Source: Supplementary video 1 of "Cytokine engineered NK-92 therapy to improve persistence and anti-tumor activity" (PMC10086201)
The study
The authors fuse IL-2 to a transmembrane domain and mCherry and express it in the human natural killer line NK-92 ("MBP NK" cells), then compare these with parental NK-92 cells in proliferation and tumour-killing assays.

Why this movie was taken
It belongs to a set (Videos S1-S6) filming NK cells with K562 human chronic myelogenous leukaemia cells in PDMS microwells, in coculture medium without added IL-2. Live confocal imaging, fluorescence over a grey transmitted-light view; dark rounded squares are well walls. Blue: NK cells (CellTracker blue). Green: K562 cells (calcein AM, a live-cell dye). Red: ethidium homodimer 1, which marks dead cells; MBP NK cells also carry mCherry. The set covers parental and MBP NK cells at effector-to-target ratios of 2:1, 1:1 and 1:2. The caption does not say which this is; file order suggests parental NK-92, perhaps at 2:1, but this is unsure. Frame interval, duration and scale are not given.

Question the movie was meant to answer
How do NK cells behave towards K562 cells sharing a well, and do the targets die, and if so when?

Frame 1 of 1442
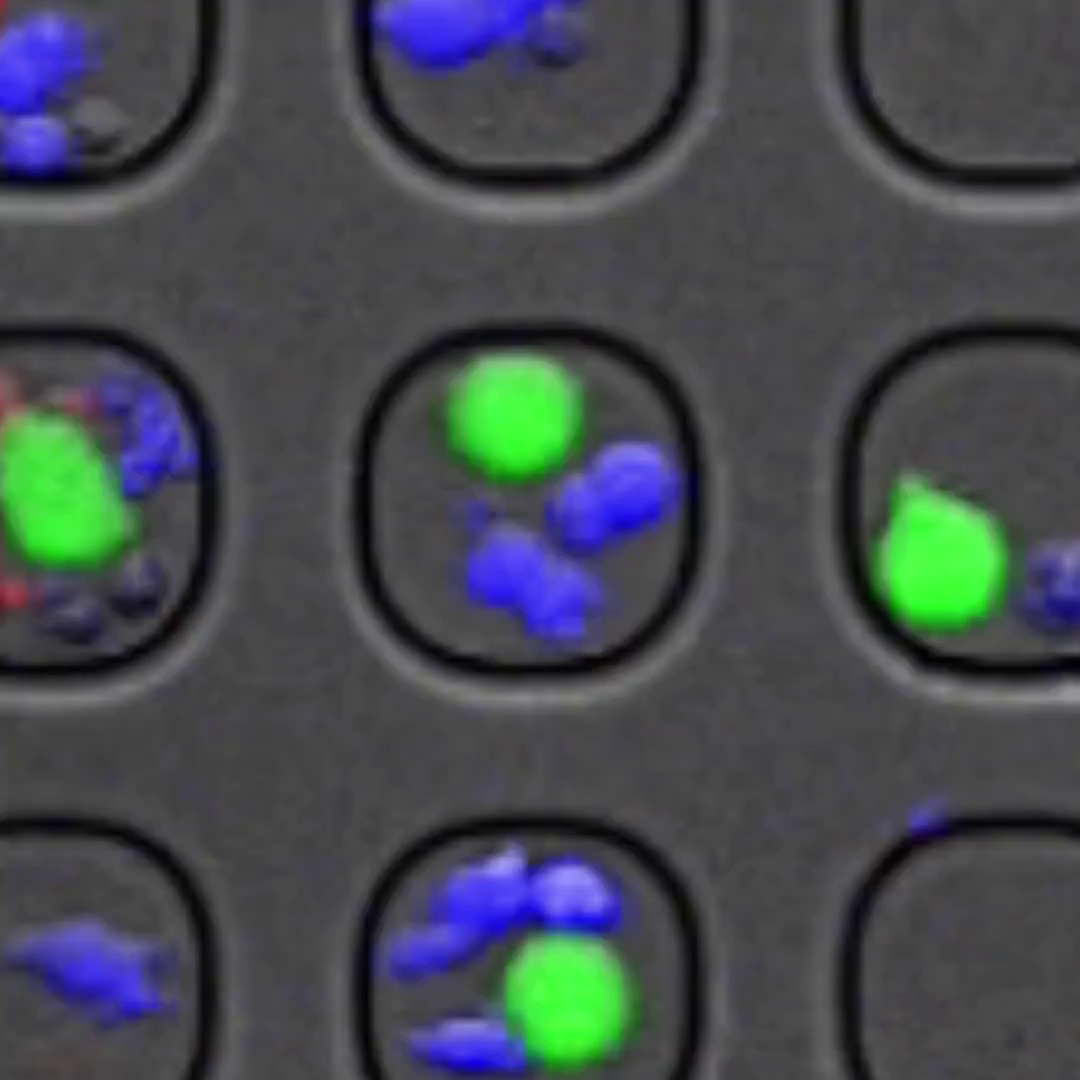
Each microwell confines a few NK-92 killer cells with K562 leukaemia cells, so every encounter can be followed to its outcome. K562 cells carry very little MHC class I and display ligands for activating NK receptors, which makes them classic NK targets. In other work, an NK cell that recognises one builds an immune synapse, polarises its lytic granules and releases perforin and granzymes. Here, a K562 cell keeps calcein only while its membrane is intact, so lysis should show as calcein loss and ethidium entry. NK-92 cells also depend on IL-2, and none is added, so the movie tests whether these cells can still find and kill targets.

At the start the K562 cells in view are alive, all bright with calcein. Many NK cells are elongated or lobed, as crawling lymphocytes are, while the K562 cells are mostly round. In one well NK cells already press against a smooth K562 cell; in the central well the target sits just apart from the NK cells. Contact alone does not show that a lytic synapse has formed. Another well already holds ethidium-range signal and faintly labelled, shrunken cells beside a misshapen but calcein-bright K562 cell, probably earlier death, although mCherry could contribute if these are MBP NK cells.

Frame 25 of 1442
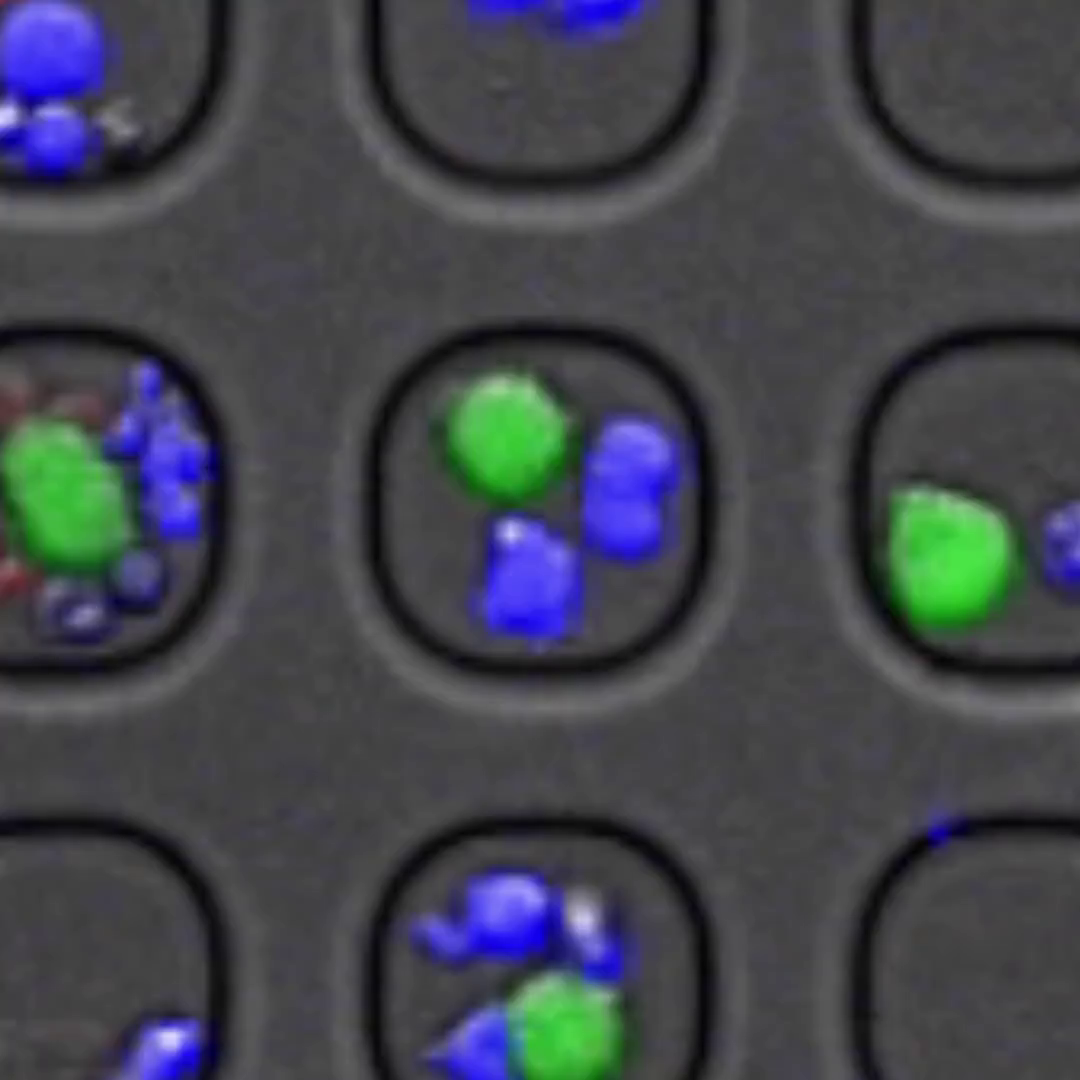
The NK cells are actively crawling and changing shape, and one has widened its contact with a target without yet killing it. In the well where NK cells already touched a K562 cell, the flattened neighbour is now a wedge, its broad face against the leukaemia cell and its narrow end trailing. That shape suggests adhesion and actin-driven spreading, as in early synapse formation, though granule polarisation cannot be seen. Another NK cell there has narrowed but still touches the target. A lone NK cell in a neighbouring well has crawled to the wall, so motility does not require a target. In the central well, the NK cells have reshaped but remain beside their target.

Calcein has dropped by about a fifth in every K562 cell at once, touched or not, while they keep their outlines and show no new ethidium. Such an equal, single-step fall most likely reflects a change in imaging rather than lysis, so it says nothing about NK attack. In the well with earlier death, a CellTracker-labelled mass looks more beaded, perhaps from NK blebbing.

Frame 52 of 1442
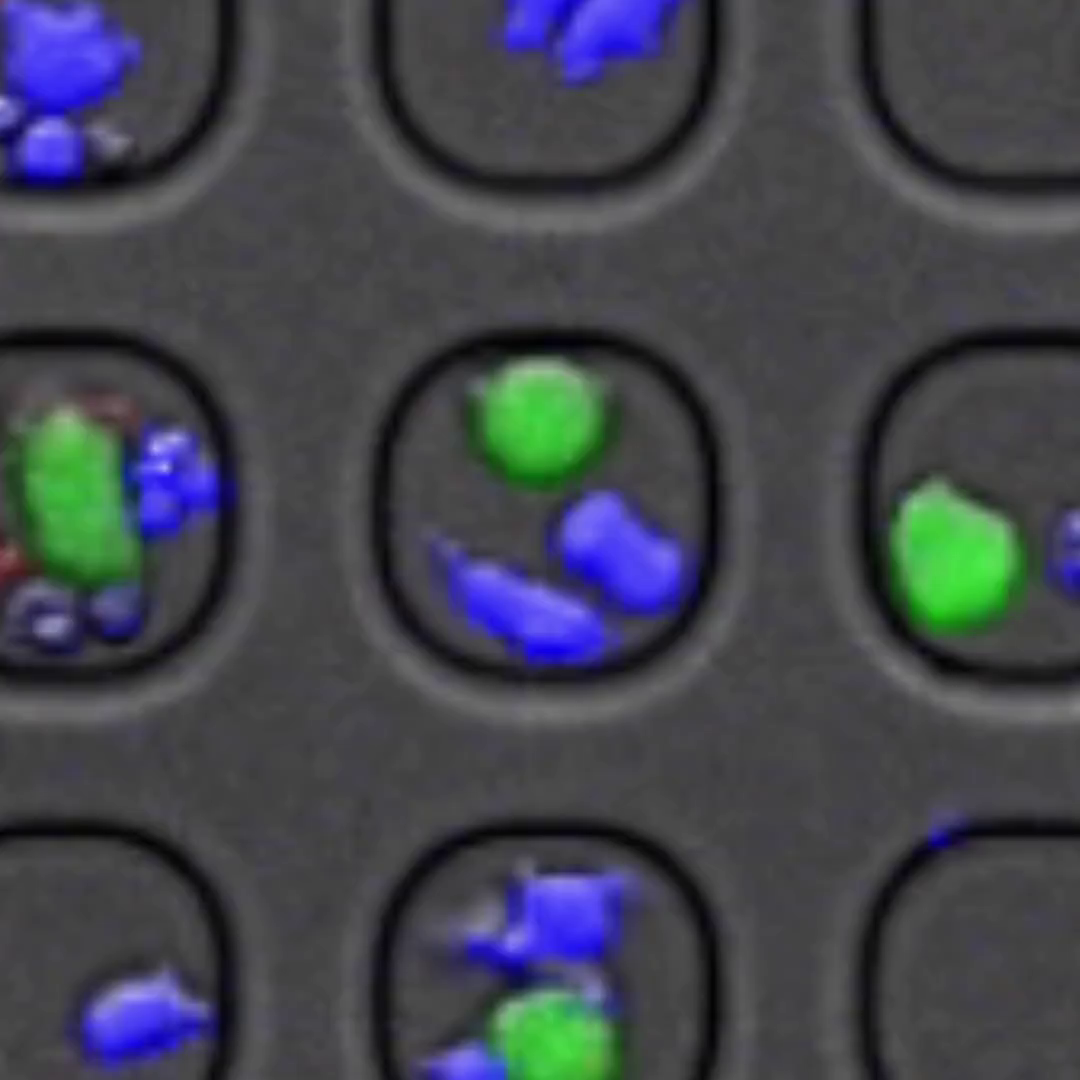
The NK cells are still searching and reshaping rather than committing to a kill. In the central well, one has stretched from a compact block into a spindle with a thin pointed end, lying along the wall side away from the K562 cell; its partner has also shifted away. The target now sits against the opposite wall, still round and calcein-filled. Close quarters alone have therefore not produced a stable conjugate here, perhaps because contacts were too brief for integrin adhesion and activating signals to build up.

In the well below, the wedge-shaped NK cell keeps its contact, and the upper one has become angular with several protrusions, yet their target still holds calcein. A previously round NK cell in another well is now ruffled, with no K562 cell visible nearby.

Beside the earlier deaths, the beaded NK mass has compacted against its elongated K562 neighbour. That K562 cell looks dimmer than the others, possibly from early calcein leakage, but without clear ethidium entry it cannot be called dying.

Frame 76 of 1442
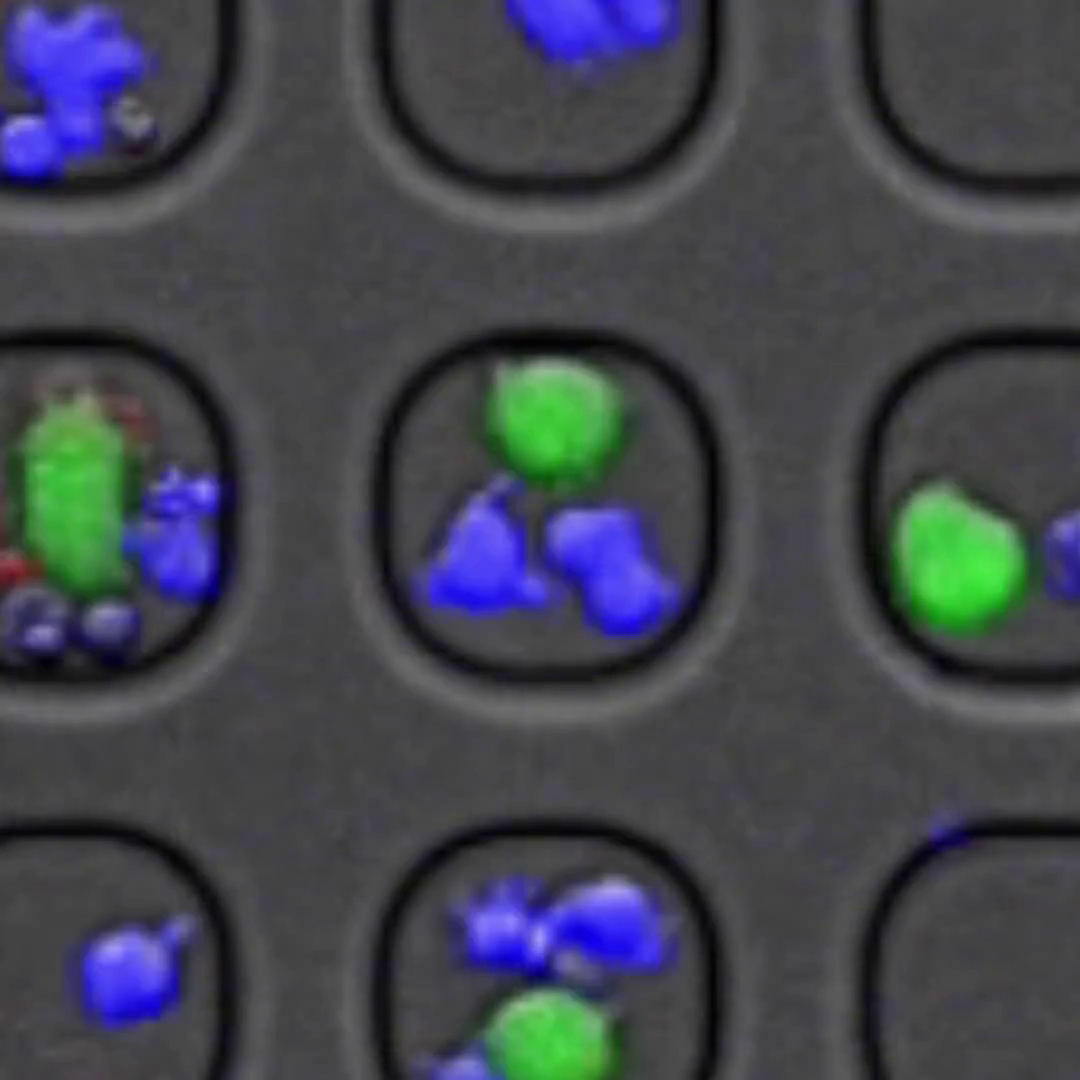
The NK cells are still probing, and one in the central well has turned back toward its target. The former spindle has shortened into a broad-based cell with a thin process pointing at the K562 cell and ending close to it. The process is probably an actin-driven exploratory protrusion; a trailing uropod could look similar, so direction alone does not prove recognition. Its partner is now two-lobed, and the target remains round and calcein-filled.

In the well below, the upper NK material has resolved into a spiky body and a smoother one, joined or touching. Two overlapping cells separating is likelier than division, since no mitotic rounding was seen. Both now sit slightly off the target, while the wedge-shaped NK cell holds on, still without lysis.

Beside the earlier deaths, the beaded NK mass has grown a smooth lobe along the wall and keeps only a narrow link to the K562 cell, which makes the blebbing I suggested less certain. That K562 cell has not clearly dimmed further, weakening the case for calcein leakage.

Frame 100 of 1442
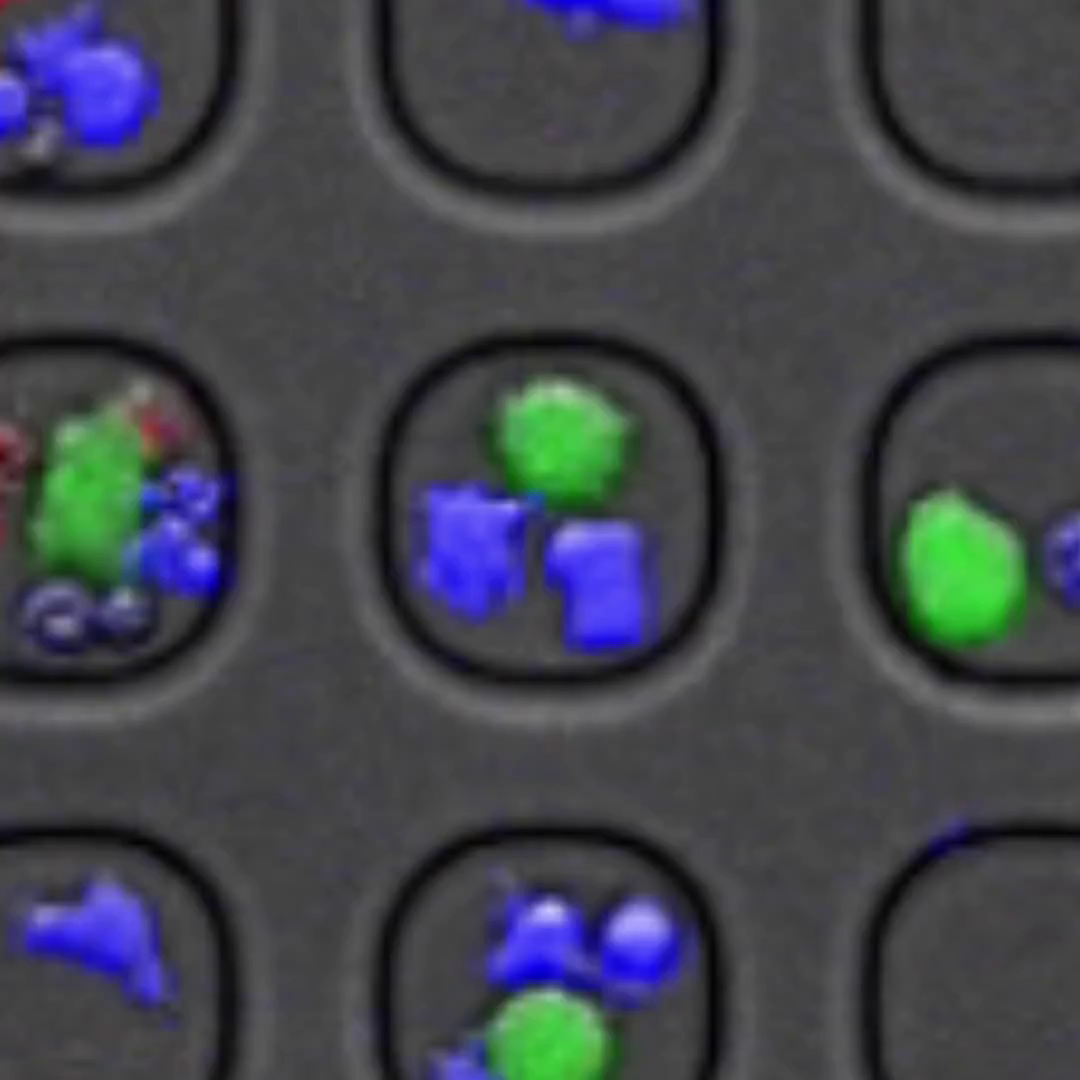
The NK cells have moved from probing to touching: in the central well, the NK cell that was pointing a process at its target now reaches the edge of the K562 cell. That makes the process more likely an exploratory protrusion than a trailing uropod. The contact is narrow and the NK cell body has become blocky without flattening onto the target, so this looks like a tether, probably integrin-based, rather than a mature synapse. The target's outline is slightly rougher, but it keeps calcein.

In the well below, the spiky NK cell has drawn in most of its spikes and now abuts the target, while its neighbour has rounded up beside it. Even with the wedge-shaped NK cell still attached, this target remains smooth and calcein-filled.

Beside the earlier deaths, the K562 cell has shortened and become irregular and patchier, with NK material now touching it at two places. This could be early injury, but calcein persists and the ethidium signal lies at its margin, so lysis is not established. The ring-like NK lobes make blebbing plausible again.

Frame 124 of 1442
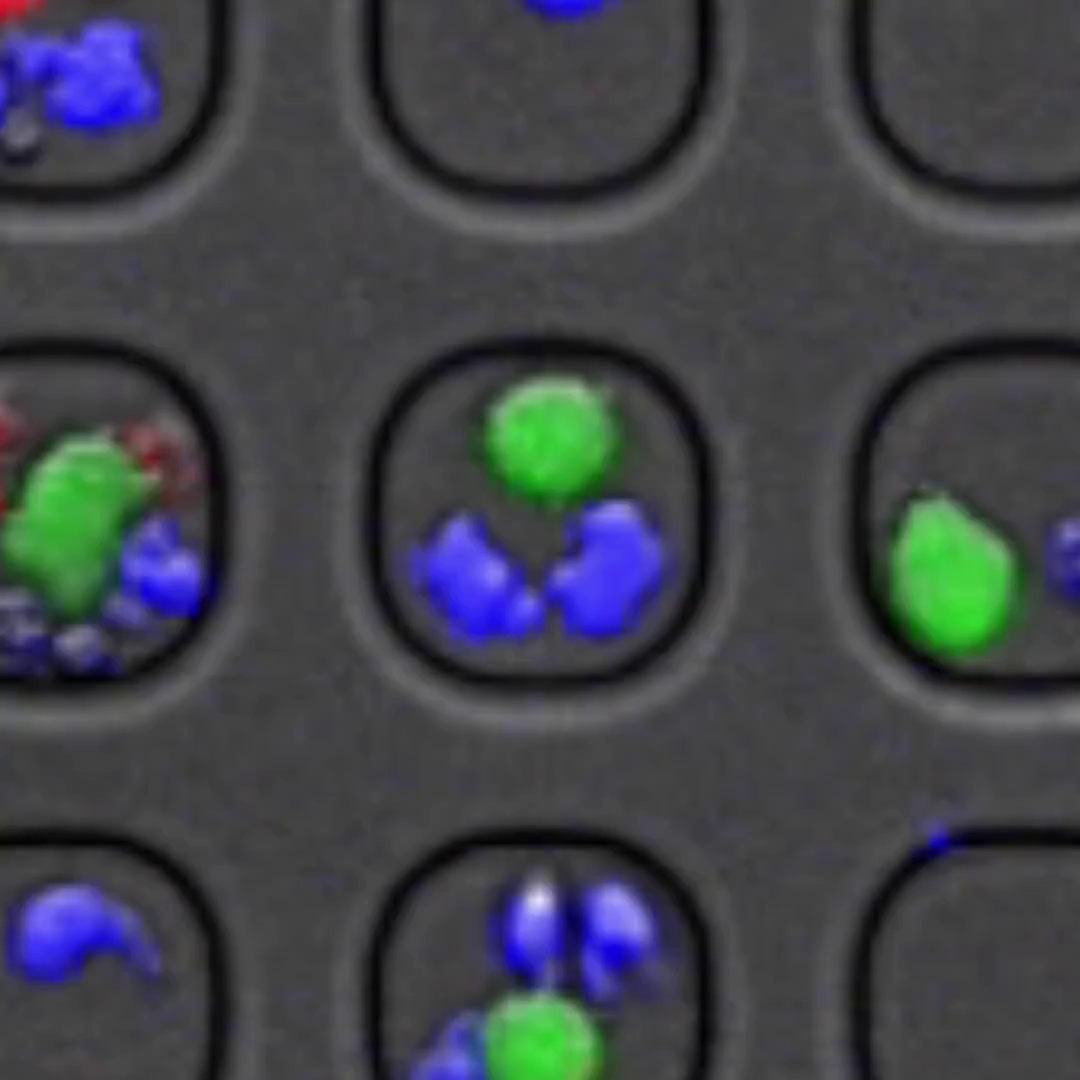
The NK cells are making reversible contacts. In the central well, the NK cell that had reached its target has let go: its process is gone, its body has become lobed, and a gap separates it from the K562 cell. Its partner has extended toward the target's other side without clearly attaching. The K562 cell is round and smooth again, so a touch seen at only one time point left no visible injury. Probably the tether did not gather enough integrin and activating-receptor signal to become a stable synapse.

In the well below, the two upper NK cells have separated and elongated. One keeps only a fine strand toward the target, while the wedge-shaped cell stays attached at the side, still without lysis. The lone NK cell nearby now has a rounded body and a tapering tail, probably a uropod.

Beside the earlier deaths, the K562 cell has lengthened and smoothed and retains calcein, so the patchiness I called possible early injury was more likely reversible shape change.

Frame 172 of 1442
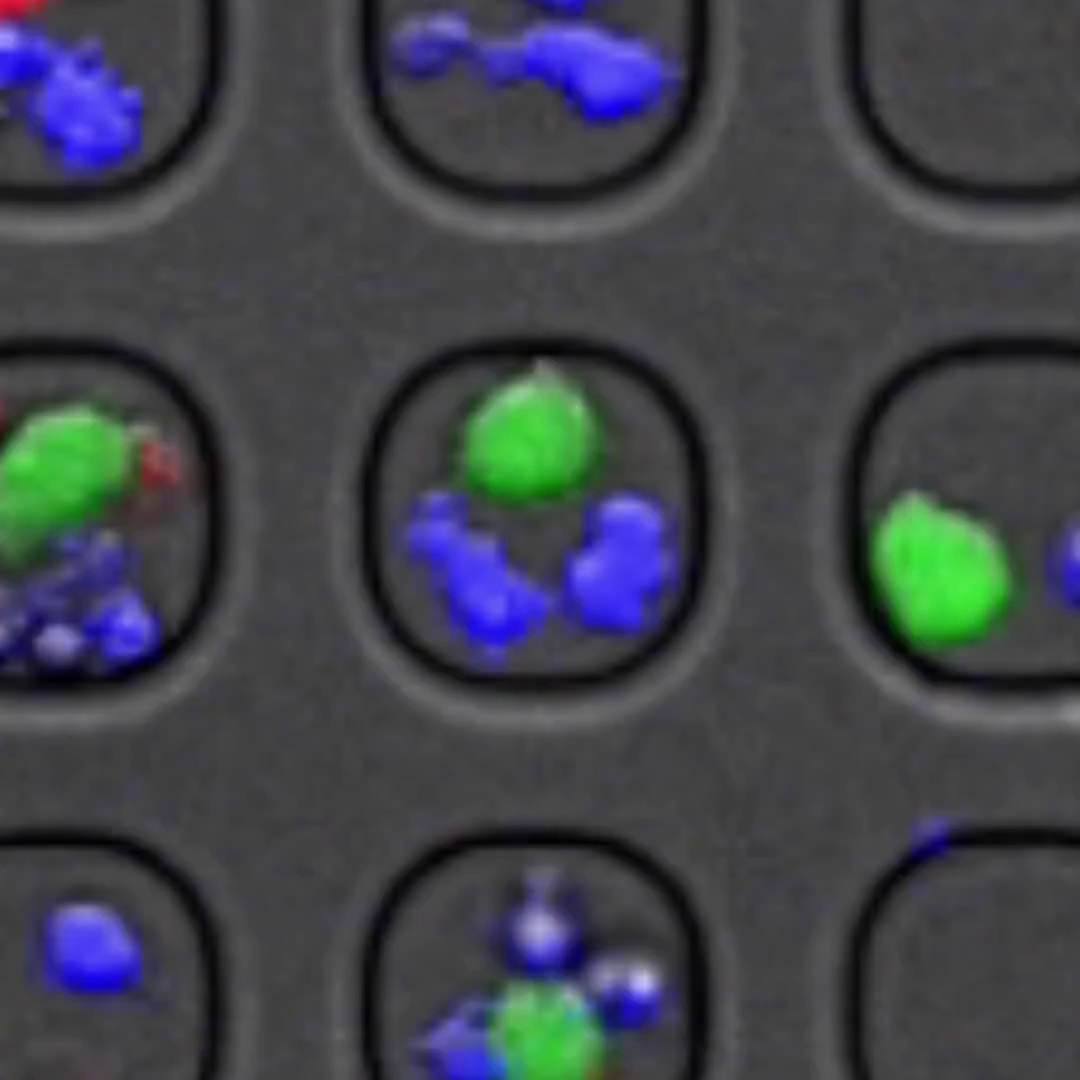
In the well below the central one, the interaction has changed character. The two upper NK cells, elongated until recently, have contracted into small, refractile bodies with much less CellTracker signal, one against the target and one just off it. They may be shrinking and dying, or detaching and rounding out of focus; ethidium entry is not evident in them. Their target is now rougher and patchier, with a small ethidium-range spot at its lower margin while the wedge-shaped NK cell stays attached. This could be the first membrane damage, but the spot may belong to a neighbour, and the calcein still retained argues against full lysis.

In the central well, both NK cells keep remodelling. One has extended a knobbed lobe toward the target, which still holds calcein, so probing continues without a stable synapse.

Beside the earlier deaths, the NK mass has broken into dim, vesicle-like beads, strengthening the blebbing interpretation and suggesting NK death, while its K562 neighbour remains calcein-filled. The lone NK cell has withdrawn its tail and rounded, probably pausing migration.

